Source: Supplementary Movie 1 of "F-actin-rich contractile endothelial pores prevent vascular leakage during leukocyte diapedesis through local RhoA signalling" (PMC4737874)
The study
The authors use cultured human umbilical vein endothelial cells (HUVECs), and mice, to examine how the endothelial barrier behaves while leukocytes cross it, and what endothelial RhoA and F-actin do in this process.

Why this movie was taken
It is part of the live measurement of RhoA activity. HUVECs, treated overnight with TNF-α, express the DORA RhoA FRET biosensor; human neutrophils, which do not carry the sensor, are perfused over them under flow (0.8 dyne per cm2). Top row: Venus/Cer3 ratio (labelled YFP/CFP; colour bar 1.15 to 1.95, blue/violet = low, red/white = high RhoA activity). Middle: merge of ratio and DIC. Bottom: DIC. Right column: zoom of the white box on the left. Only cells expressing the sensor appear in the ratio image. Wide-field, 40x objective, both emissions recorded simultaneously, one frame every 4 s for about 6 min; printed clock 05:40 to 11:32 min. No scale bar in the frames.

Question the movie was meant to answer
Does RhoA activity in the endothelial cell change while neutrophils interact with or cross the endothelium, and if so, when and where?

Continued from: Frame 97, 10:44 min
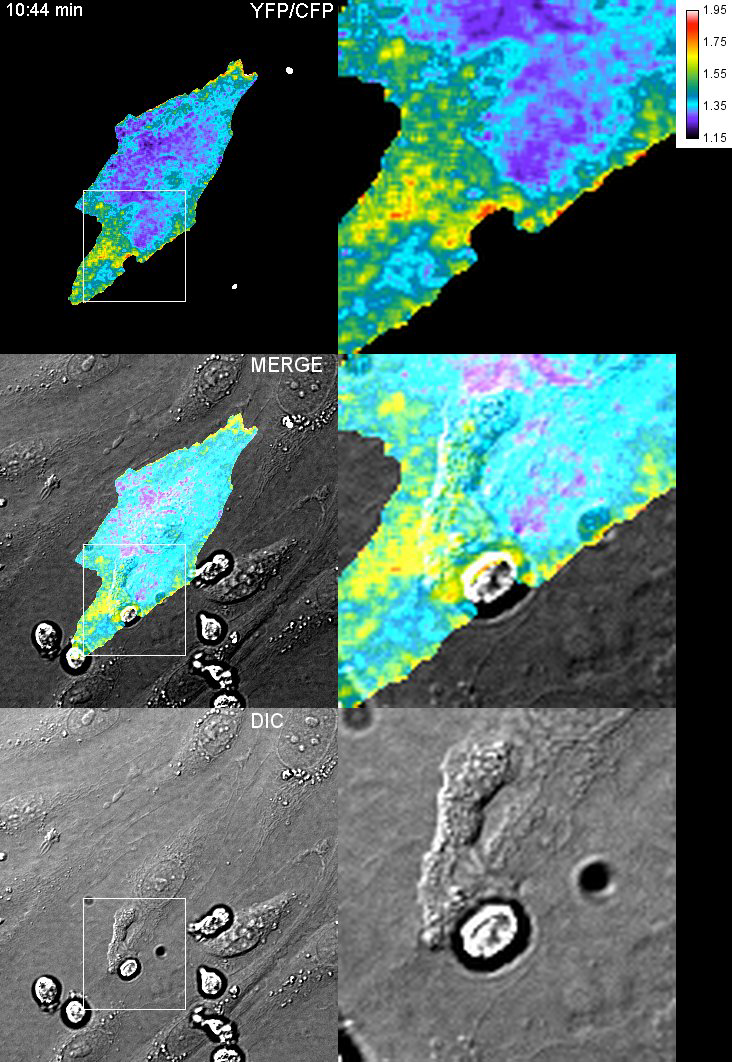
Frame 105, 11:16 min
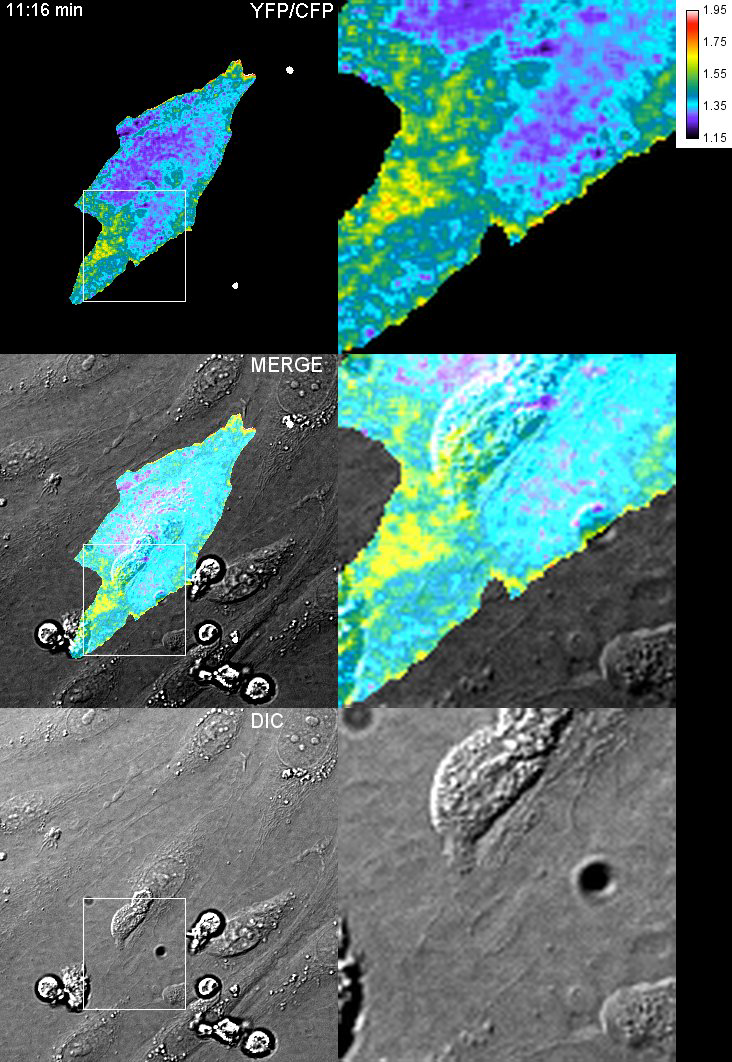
The neutrophil completes its crossing and moves on beneath the sensor-bearing HUVEC, the movie's first full passage at a cell reporting RhoA. The refractile body empties quickly: by 10:56 it is a small remnant as the flat part swells, and by 11:04 only a rear knob remains at the margin, about 75 s after the lamella was first detectable. Rear contraction probably detaches this tail, since by 11:12 the neutrophil has pulled inward toward the HUVEC's nucleus, trailing a thin remnant.

The HUVEC's indentation narrows to a shallow notch by 11:12, so the passage closes behind the neutrophil. RhoA activity beside it stays near 1.53 to 10:56 and 1.50 to 11:04, then falls to 1.42 by 11:16. It is still high when the distorting body has almost gone, so optics alone do not explain it; activation during late passage and closure, then shutdown at the exit, fits this order. The patch toward the concave flank stays high.

Another crossing begins on neighbouring endothelium, beyond the opposite margin: from 10:48 a thin lobe spreads from one side of a refractile neutrophil, and a second granular lobe forms on another side by 11:04. The neutrophil at the tail tip extends a broad, granular, ruffled front, more like crawling than entry.

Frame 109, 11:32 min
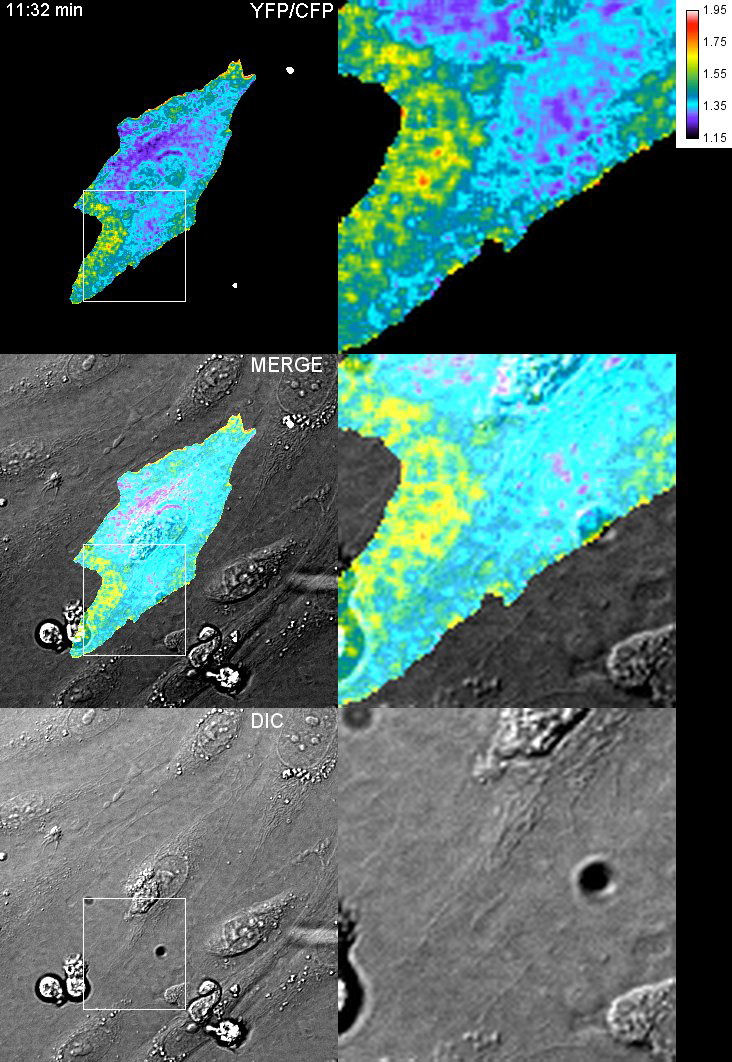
The neutrophil migrates deeper beneath the sensor-bearing HUVEC, and its sliding contour now overlaps the nuclear region. Its rear clears most of the boxed area by 11:28, and fine lines behind it could be retraction fibres or endothelial stress fibres.

Endothelial RhoA separates into two behaviours. At the exit it is back near its level before the crossing, about 1.38–1.40 by 11:24, apart from a thin high-ratio rim as the notch reopens slightly at 11:20–11:28 and then shallows again. The patch toward the concave flank holds near 1.55, well above its level before entry, and activity spreads along the concave edge toward the cell body. With no refractile body over this area, optical distortion is unlikely, so a local response that outlasts passage is credible. ROCK-driven tension could help reseal the barrier, but force is not shown.

The neighbouring crossing advances: the neutrophil's refractile body shrinks while its flat, granular lobes enlarge, though it is not finished. The neutrophil at the tail tip keeps a refractile rear behind its ruffled front, so it is probably crawling apically. Two others on neighbouring cells are lost, probably to flow.

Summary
TNF-α-inflamed HUVECs capture neutrophils from flow, probably through selectins and then integrin–ICAM-1 bonds, and leave them to find a way through. One neutrophil reaches the sensor-bearing HUVEC at 05:44, crawls onto its tail, and stays firmly attached while others are captured and lost. From about 07:04 to 09:44 it repeatedly extends and withdraws protrusions at the margin opposite the concave flank. A neighbouring neutrophil crosses sensor-free endothelium from 08:28 to 09:04. The first then crosses: a faint lamella appears beneath the sensor HUVEC from about 09:50, the refractile body empties by 11:04, and the rear is free by 11:12. It crawls on to the nuclear region by 11:32, while a third crossing, begun at 10:48 in a neighbouring cell, is unfinished.

At the crossing site RhoA activity stays at baseline through adhesion and probing, rises just before and during passage, and returns almost to baseline after it. Elsewhere RhoA and myosin activity put an actin ring around the leukocyte under tension and limit leakage (PMC9827561); here the exit notch shrinks unsteadily, and force was not measured.

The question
Largely answered for this one event. At the exit the ratio is about 1.38 before 09:30, 1.42 at 09:36, 1.55 at its peak at 10:40, 1.50 at 11:04 when the body has nearly gone, and about 1.40 from 11:20. A patch between exit and concave flank rises from about 1.50 to 1.57 and stays near 1.55 to the end. The outer flank is less informative: it starts near 1.50, falls to 1.43, and is back near 1.50 by 08:36, before entry. Adhesion, crawling and early probing give no local rise (07:08, 07:52). In the companion movie with a RhoA-insensitive sensor, the site of a similar crossing shifts by only about 4%, against about 11% here, so optics and thin edges probably explain a small part. This is one crossing at one sensor cell; timing and place do not prove cause.

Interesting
1. RhoA activity ends at the exit within about 20 s of the body clearing it, but persists in the patch beside it. ICAM-1 can recruit RhoA-activating GEFs (PMC5700119), so the migrating cell might keep signalling from below, or tension could spread through stress fibres; neutrophils at the tail tip could also contribute. Sure of the pattern, unsure of cause. Test: ratio kinetics over many crossings, with the insensitive sensor, traction imaging and ROCK inhibition.

2. The neutrophil probes one margin site for nearly three minutes before entering there, and the local RhoA rise starts some 15 s before its lamella can be seen. Uneven ICAM-1 sets crossing hotspots elsewhere (PMC9827561); this site may be ICAM-1-rich, a weak junction, or slowly made permissive. The lead time is uncertain because the body could hide an earlier foot. Test: label VE-cadherin and ICAM-1 live, and image the foot from below.

3. Transfer takes nearly 40 s in the neighbouring cell but about 75 s here. Pore stiffness or route might set the speed; with two completed events, chance or sensor expression could explain it. Low confidence. Test: time many crossings, with and without sensor and RhoA inhibition, while tracking the nucleus.

